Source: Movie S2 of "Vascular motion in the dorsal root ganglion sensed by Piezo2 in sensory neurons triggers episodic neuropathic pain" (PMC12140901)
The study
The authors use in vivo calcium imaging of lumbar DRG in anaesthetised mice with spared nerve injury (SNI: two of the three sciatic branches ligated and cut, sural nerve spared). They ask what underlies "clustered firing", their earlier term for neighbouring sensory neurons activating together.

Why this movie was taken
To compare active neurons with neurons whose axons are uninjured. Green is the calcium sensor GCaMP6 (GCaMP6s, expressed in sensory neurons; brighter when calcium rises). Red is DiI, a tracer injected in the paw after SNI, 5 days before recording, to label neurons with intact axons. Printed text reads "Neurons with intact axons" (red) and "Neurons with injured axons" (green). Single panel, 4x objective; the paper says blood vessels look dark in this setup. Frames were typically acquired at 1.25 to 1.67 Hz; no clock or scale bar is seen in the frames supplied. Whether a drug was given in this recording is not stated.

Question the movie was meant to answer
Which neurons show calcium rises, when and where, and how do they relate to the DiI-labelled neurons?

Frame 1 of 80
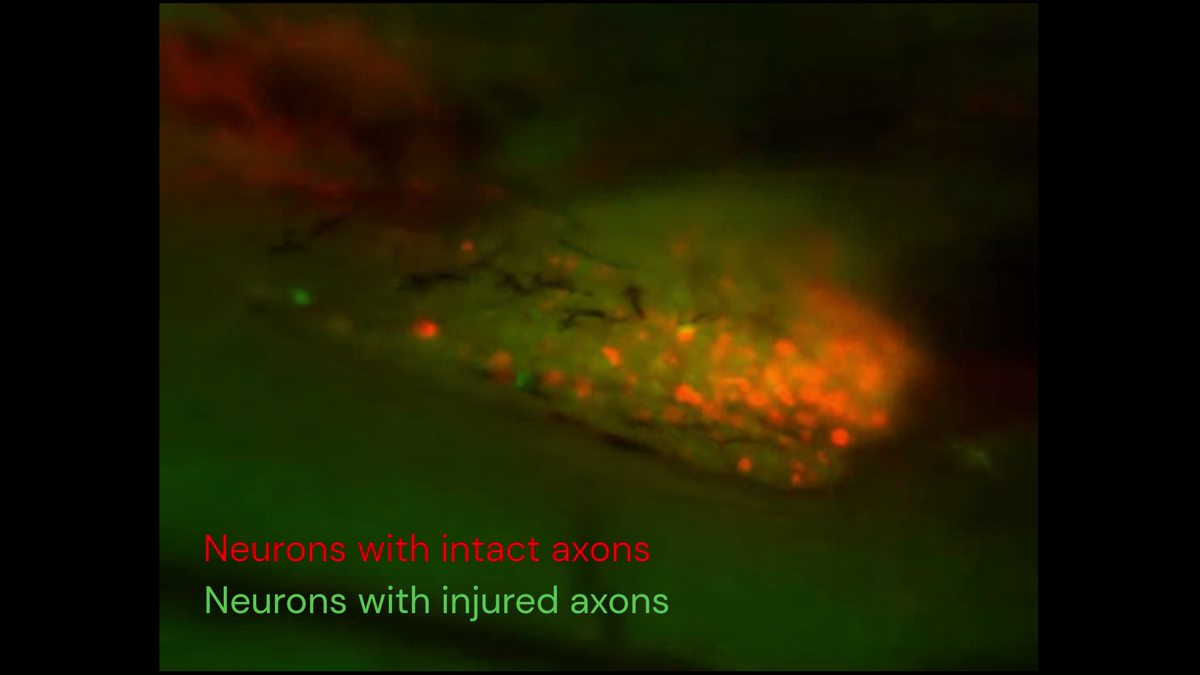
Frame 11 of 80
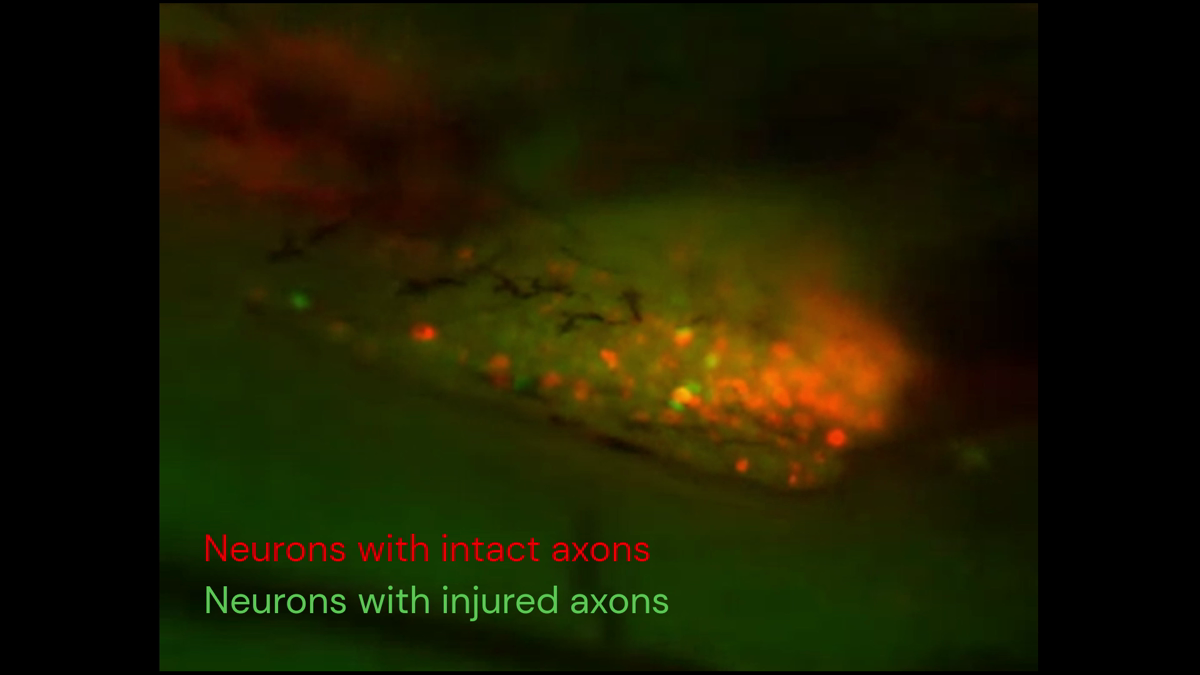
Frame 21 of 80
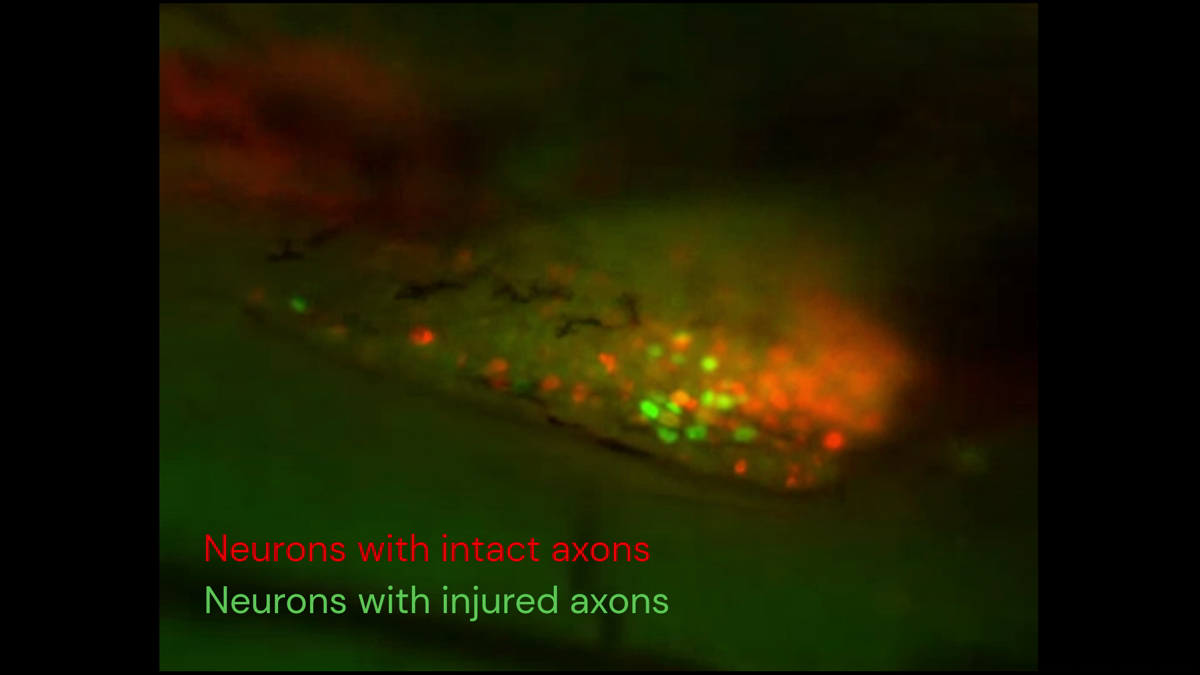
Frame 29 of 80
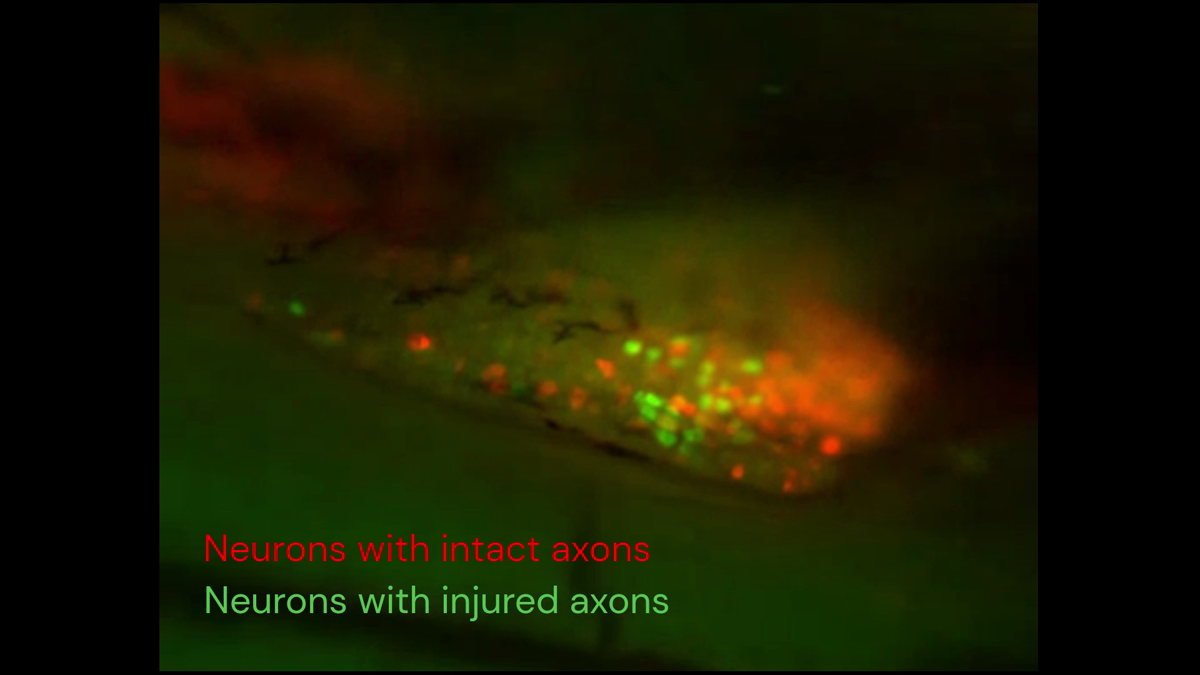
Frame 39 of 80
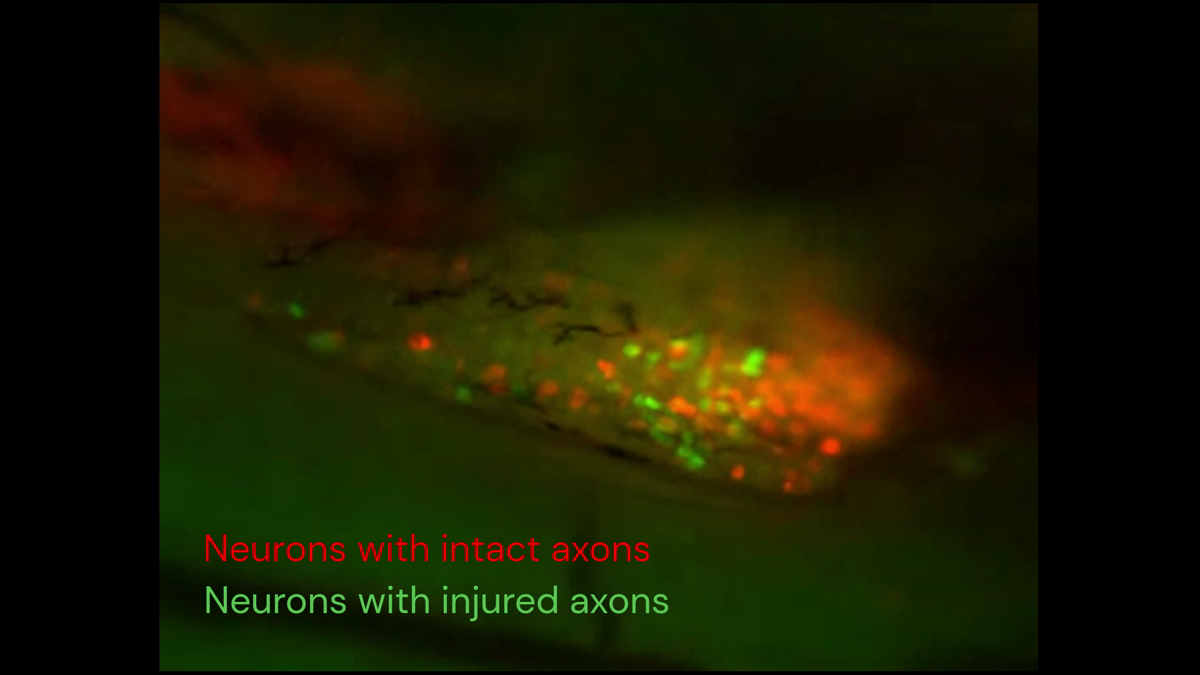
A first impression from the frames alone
Ganglion tissue slides and deforms unevenly over the same interval in which the clustered event grows. Frames: vessels and bordering tissue start moving toward the lower margin around frames 3 to 5, as the first soma raises its calcium. They nearly stop by about frame 45, when most activity is falling. The displacement is graded across the ganglion, so the tissue is sheared or tilted and not simply shifted. Knowledge: sensory neurons and their glia can carry mechanosensitive channels, and sympathetic activation can change vessel calibre. Inference: vessel or tissue strain could trigger or sustain the firing, or a sympathetic discharge or muscle twitch could cause both. The order is unresolved at this frame rate.

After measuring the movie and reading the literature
Ganglion slides and narrows during one firing cluster
In one recording of an injured mouse's sensory ganglion, the tissue slid and its visible width shrank about 6% while 21 neurons lit up one after another; nine other bouts of firing in three other movies came with far less motion, and whether the slide caused the firing here cannot be tested.

The movement is real; its role in the firing is not testable here. This is one event in one movie. The recording has no quiet baseline, no equally fast slide without firing turned up elsewhere, and the strain map is too noisy at the scale of single cells (split-half correlation 0.22).

Over frames 1-45 the injured ganglion slid toward the spinal cord, about 17 pixels at its centre, and its visible width shrank about 6% while its length changed by 1% or less. Bordering tissue moved about 30 pixels, dark vessels 22-24, the lower margin 12-13, and printed text none; red and green agreed. The cord was nearly still, by a weak measurement. Tilt and squeezing look alike in projection. About a third of frames are repeats.

After correcting the motion, one neuron rose at frame 5 and twenty more at frames 12-36. Calcium then fell while the tissue stayed displaced. Recruitment ran outward: later cells lay farther from the first (rho 0.79; 0 of 2,000 shuffles as large). A local source would do this, and so could a mechanical trigger acting at one point.

Clusters do not need such a slide. In S4, S5 and S7, 9 of 9 clear activity rises came with 2 pixels or less of net slide and about 1% or less width change. Two results lean the other way: width change was somewhat greater during rises in S7 (p=0.04) and S5 (p=0.07), uncorrected, and the fastest narrowing in any tracked movie is the one in S2, during a cluster. S4 showed neither effect. In S4, slow drift reached 6.8% without a large cluster, but it was too slow to serve as a matched control. Local strain did not differ between 21 active and 18 nearby DiI cells, a null I now give little weight.

The paper argues that small-vessel motion, sensed by Piezo2, triggers clusters; it saw vascular events before 17 of 51 baseline clusters. It uses this recording, in Fig. S1, only to show that DiI-labelled cells rarely join. Poking cellular areas evoked essentially no clusters, unlike vessels. None of the figures I viewed plots whole-ganglion motion. Other laboratories treat DRG movement as a nuisance to clamp and register.

I think a shift of the preparation, overlapping an ordinary spreading cluster, is the likeliest account, at about even odds. A common bodily cause is the main alternative. The practical lesson is modest: vessel displacement should be measured against the surrounding tissue before it is called vascular.

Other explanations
1. Common cause, such as muscle activity, lightening anaesthesia or sympathetic discharge (about 20%). Fits the timing; no EMG, blood pressure or drug record.

2. Local vessel motion seeds the cluster, hidden under the larger slide (about 15%). For: the paper saw vascular events before 17 of 51 baseline and 24 of 58 PE clusters, and Piezo2 knockdown and channel blockers reduce clusters. Open: small-vessel calibre near the seed could not be measured.

3. Whole-ganglion strain triggers this cluster (about 12%). For: narrowing precedes the 20 later recruitments (16), and the weak S7 and S5 associations (39). Against: not necessary in 9 of 9 rises elsewhere; in S4 strain drifted from about 3.5% to 6.8% (frames 265-457) without a large cluster, though slowly and with a few dim cells; poking cellular areas, unlike vessels, evoked essentially none in the paper (Fig. 5E). Active and interspersed DiI cells had similar strain (-4.9% in 21, -4.8% in 18, p=0.88; onset versus strain rho 0.00 at frame 45 and up to 0.29, p=0.21, at frame 15), but given the 0.22 reliability this null carries little weight.

4. Firing causes the motion, for example by a reflex (about 3%). In S5 strain reversed at about frame 690 after activity rose at about 650-665, one case; in S2 motion is present before most recruitment.

5. Display or channel artefact (under 1%): static text, agreeing channels, graded field.

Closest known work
Nearest: PMC12140901 (opened, source). Same: motion close to injured sensory neurons around clusters. Differs: it attributes triggering to local vessels and has no tissue displacement map. PMC6625980 (opened): DRG motion after laminectomy is a known problem; respiration and heartbeat motion typically under 2 um with their mount; stacks registered. PMC11017743 (opened): recommends no visible DRG movement and uses motion correction. Neither studies motion as a trigger. PMC4565551 (not opened, abstract): chronic DRG compression, a sustained implant. PMC11491361 (not opened): vessel-neuron mechanical coupling in the olfactory lobe. Left as new: only the measured slide and about 6% one-axis narrowing during this one cluster.

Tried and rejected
- First report's 'not supported' changed to 'cannot tell': the cell-scale strain map proved unreliable (split-half rho 0.22), so its null is weak.
- First rise-versus-quiet test rejected: its detector missed the visible first S4 cluster and S7 kept 0 of 15 patches. It had given S4 baseline p=0.04 (strain) and 0.07 (slide), which went against my reading; with a detector that finds that cluster, p=0.83 and 0.46.
- Four cells already bright at frame 1 and several dim or edge peaks were left out of the 21, chosen by hand.
- Outward-spread test uses the earliest cell as seed, which was chosen from the data; the shuffle repeats that choice. It is one event.
- First tracking returned nothing (4), rerun (7). First S4 tracking, 5 of 40 patches (21), replaced (26). S3 asterisk contaminated brightness (21), masked (34). S9 failed, 6 of 35 patches (26). bottom_bg patch overlapped text (7), replaced (29).

